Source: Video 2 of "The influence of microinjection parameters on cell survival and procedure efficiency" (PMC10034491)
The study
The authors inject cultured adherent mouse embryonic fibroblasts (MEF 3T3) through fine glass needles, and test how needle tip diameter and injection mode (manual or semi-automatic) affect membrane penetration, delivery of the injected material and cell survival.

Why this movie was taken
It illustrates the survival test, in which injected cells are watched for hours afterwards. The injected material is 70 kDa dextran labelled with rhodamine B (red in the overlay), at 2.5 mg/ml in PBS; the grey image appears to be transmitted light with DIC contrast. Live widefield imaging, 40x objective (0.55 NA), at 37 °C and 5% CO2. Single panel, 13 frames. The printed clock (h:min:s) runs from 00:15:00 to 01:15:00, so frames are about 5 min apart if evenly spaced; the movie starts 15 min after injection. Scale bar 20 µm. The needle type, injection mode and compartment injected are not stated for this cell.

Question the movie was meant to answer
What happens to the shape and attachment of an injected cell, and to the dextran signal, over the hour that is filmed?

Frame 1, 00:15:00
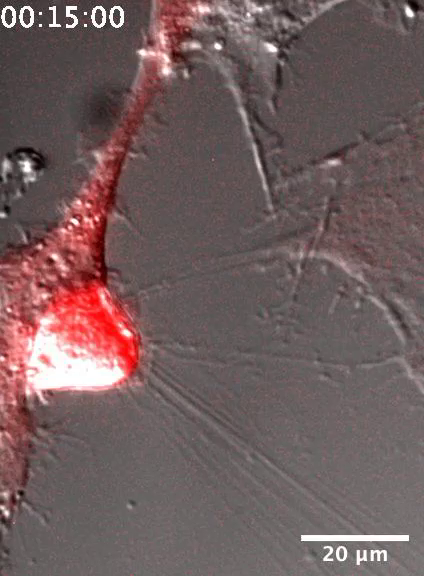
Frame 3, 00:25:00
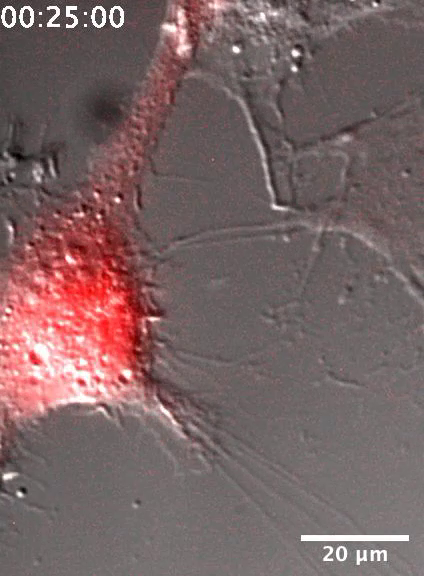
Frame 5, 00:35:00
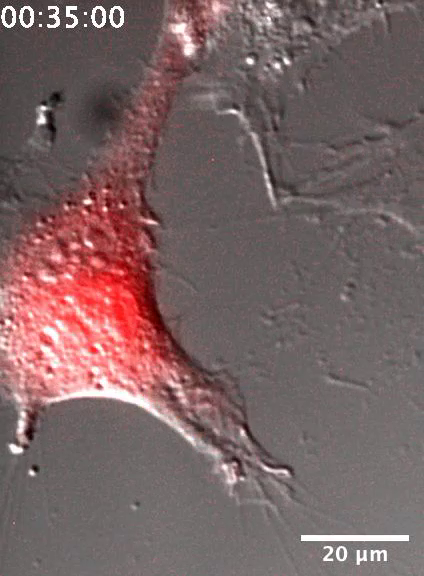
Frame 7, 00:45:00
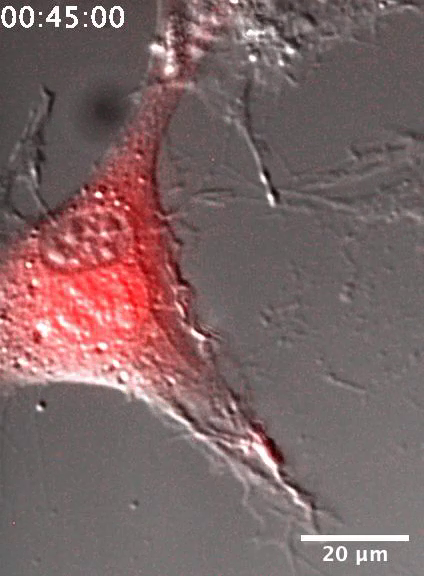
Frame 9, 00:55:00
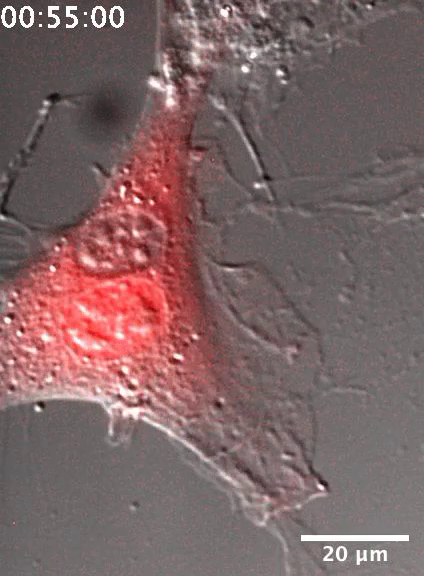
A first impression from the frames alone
A sharp dextran step at 15 min becomes one graded cytoplasm within about 10 min, which could be two connected cells merging. Seen: frame 1 has a steep border between a very bright compact body and a dimmer spread part. By frame 3 the border is gone, and later frames show two nuclei with no visible membrane between them. Known: a soluble 70 kDa dextran should usually even out over a few tens of micrometres of continuous cytoplasm within minutes, so a step still present 15 min after injection needs either a large thickness difference or a barrier. Inference: the options are (a) one binucleate cell locally rounded over its flat part, (b) fusion started at the needle wound, (c) sister cells joined by a cytokinetic bridge that leaks some dextran and then regresses, (d) overlapping cells. Option (c) would explain weak dextran in the partner and two nuclei of similar size, but no bridge is seen. The notes favour (a); the step at frame 1 keeps (b) and (c) open.

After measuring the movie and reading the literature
Injected two-nucleus cell re-spreads; merging not shown
In the one injected mouse cell filmed, the sharp red border at 15 minutes is most simply explained as a shrunken cell with two nuclei flattening out again around a dye-filled nucleus, although no earlier image or membrane marker exists to rule out that two cells had joined.

The tests that would settle whether two cells merged (an image before injection, a membrane marker, depth information) cannot be run on this material, and there is one cell in one movie. What follows is the better-supported reading, not proof.

What is seen. At 15 min a compact, steep-sided body sits against a spread, dimmer part and trails retraction fibres. Within two frames the relief relaxes and new lamella extends along the old fibres. Two nuclei later lie in one outline, with no membrane visible between them. The first reader is right that the left red border becomes graded: about 2.2-fold in frame 1, about 1.4-fold in frame 3.

The top border behaves differently. Leaving out clipped pixels, its bright-to-dim ratio falls from 2.5 but stays near two through frame 10 (the position is less certain), and it ends as the edge of the lower nucleus. That nucleus is at least 1.5 times brighter than lateral cytoplasm in 5 of 6 late frames. So much of the step does not disappear: it appears to be nuclear dye. White glare in frame 1 is partly DIC highlight, with 62% of body pixels clipped.

Does the dim part gain dextran, as merging predicts? The answer is mixed. The distal arm gains nothing over frames 2 to 5, though it rises later. Close to the body, red rises by about 30% on the left by frame 3, and the upper region doubles its total by frame 6 as its area nearly doubles. A rough model gives 30% for half mixing, so this measurement cannot exclude mixing. Thick cytoplasm flowing outward as the body flattens would do the same. The dim part was, however, already well loaded at 15 min, about 76 above background against 13 in the neighbour, so it was either continuous with the injected region or separately loaded before filming.

I infer one binucleate fibroblast, dye-loaded in one nucleus, that retracted and re-spread. Why it retracted is untested. The paper describes this movie as a round, shrunken cell that spreads, its figures show injected nuclei outshining cytoplasm, and its schematics draw the needle in the nucleus. Dextran of 70 kDa does not enter intact nuclei. Binucleate cells are common in primary mouse embryonic fibroblasts, mainly from failed division; I found no rate for this 3T3 line.

Merging before or during filming, sisters with a bridge, and overlap remain possible at a few per cent each. Nothing observed requires them, each part of the leading account is ordinary, and the nearest paper already reports the shape recovery, so interest is low.

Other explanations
(b) Fusion begun at the needle wound and opening between frames 1 and 3, about 4%. For: DIC edge vanishes, left border becomes graded, near-body red rises. Against: partner already loaded at 15 min, distal arm flat in frames 2-5, top step remains; three searches found no fibroblast precedent.
(b') Merging finished before 15 min: about 4%; not excluded, not visible here.
(c) Sister cells with a leaky bridge that regresses: about 6%. For: explains a loaded partner and two similar nuclei, and the near-body rise. Against: no bridge or furrow seen. If dextran had already equilibrated through the bridge, red cannot tell it from one binucleate cell.
(d) Two overlapping or touching cells, unevenly loaded: about 7%. For: steep left DIC edge in frame 1. Against: from frame 8 one shared outline and red around both nuclei, no edge between them.
(e) Display artefact only, about 1%: unclipped pixels still show the step, though clipping and DIC highlights exaggerate it.

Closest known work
Nearest: PMC10034491 (opened, source): same movie, already reports retraction and re-spreading; not the nuclei or the step. Left as new: only the detail that one of two nuclei is dextran-bright, which is expected from the method.
PMC13147676 (opened): binucleate cells reach close to 30% by passage 5 in primary MEFs, over 80% of genome-doubling events by cytokinesis failure. Same: two nuclei in mouse embryonic fibroblasts without fusion. Differs: primary MEFs, not 3T3, no injection.
PMC11020410 (opened): 70 kDa TRITC-dextran stays out of intact HeLa nuclei. Differs: added outside nuclei, not injected inside.
PMC2694274 (opened): 40-500 kDa dextrans injected into nuclei and imaged there at 20 h; infected cells.
PMC10165398 (opened): interphase cells losing adhesion round up and leave retraction fibres; enzyme, not needle.
PMC7860123 (search abstract only): wound-induced epithelial cell fusion in Drosophila.

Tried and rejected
My first version said the spread part gains no dextran; a check shows this holds only for the distal arm in frames 2-5 and fails near the body, so it is withdrawn in that form. Arm width-integral at row 180 also rises (1983 to 2896, frames 2-5).
Failed script, rerun. Whole-field red total (2.9 to 5.0 million) not used: the cell enters the field and clipping changes. Automatic nuclear centres in a check fell off the nuclei; hand-placed ones used. Border fits in frames 11-13 locked onto another row. Distance bins near the body include the outer cell edge. Lower-left and arm boxes fall (45 to 14, 34 to 16, frames 1-4) because these parts move or thin. The mixing model assumes a body brightness of 175 because of clipping, so its percentages are rough. Tracking the upper nucleus to frame 1 was inconclusive.

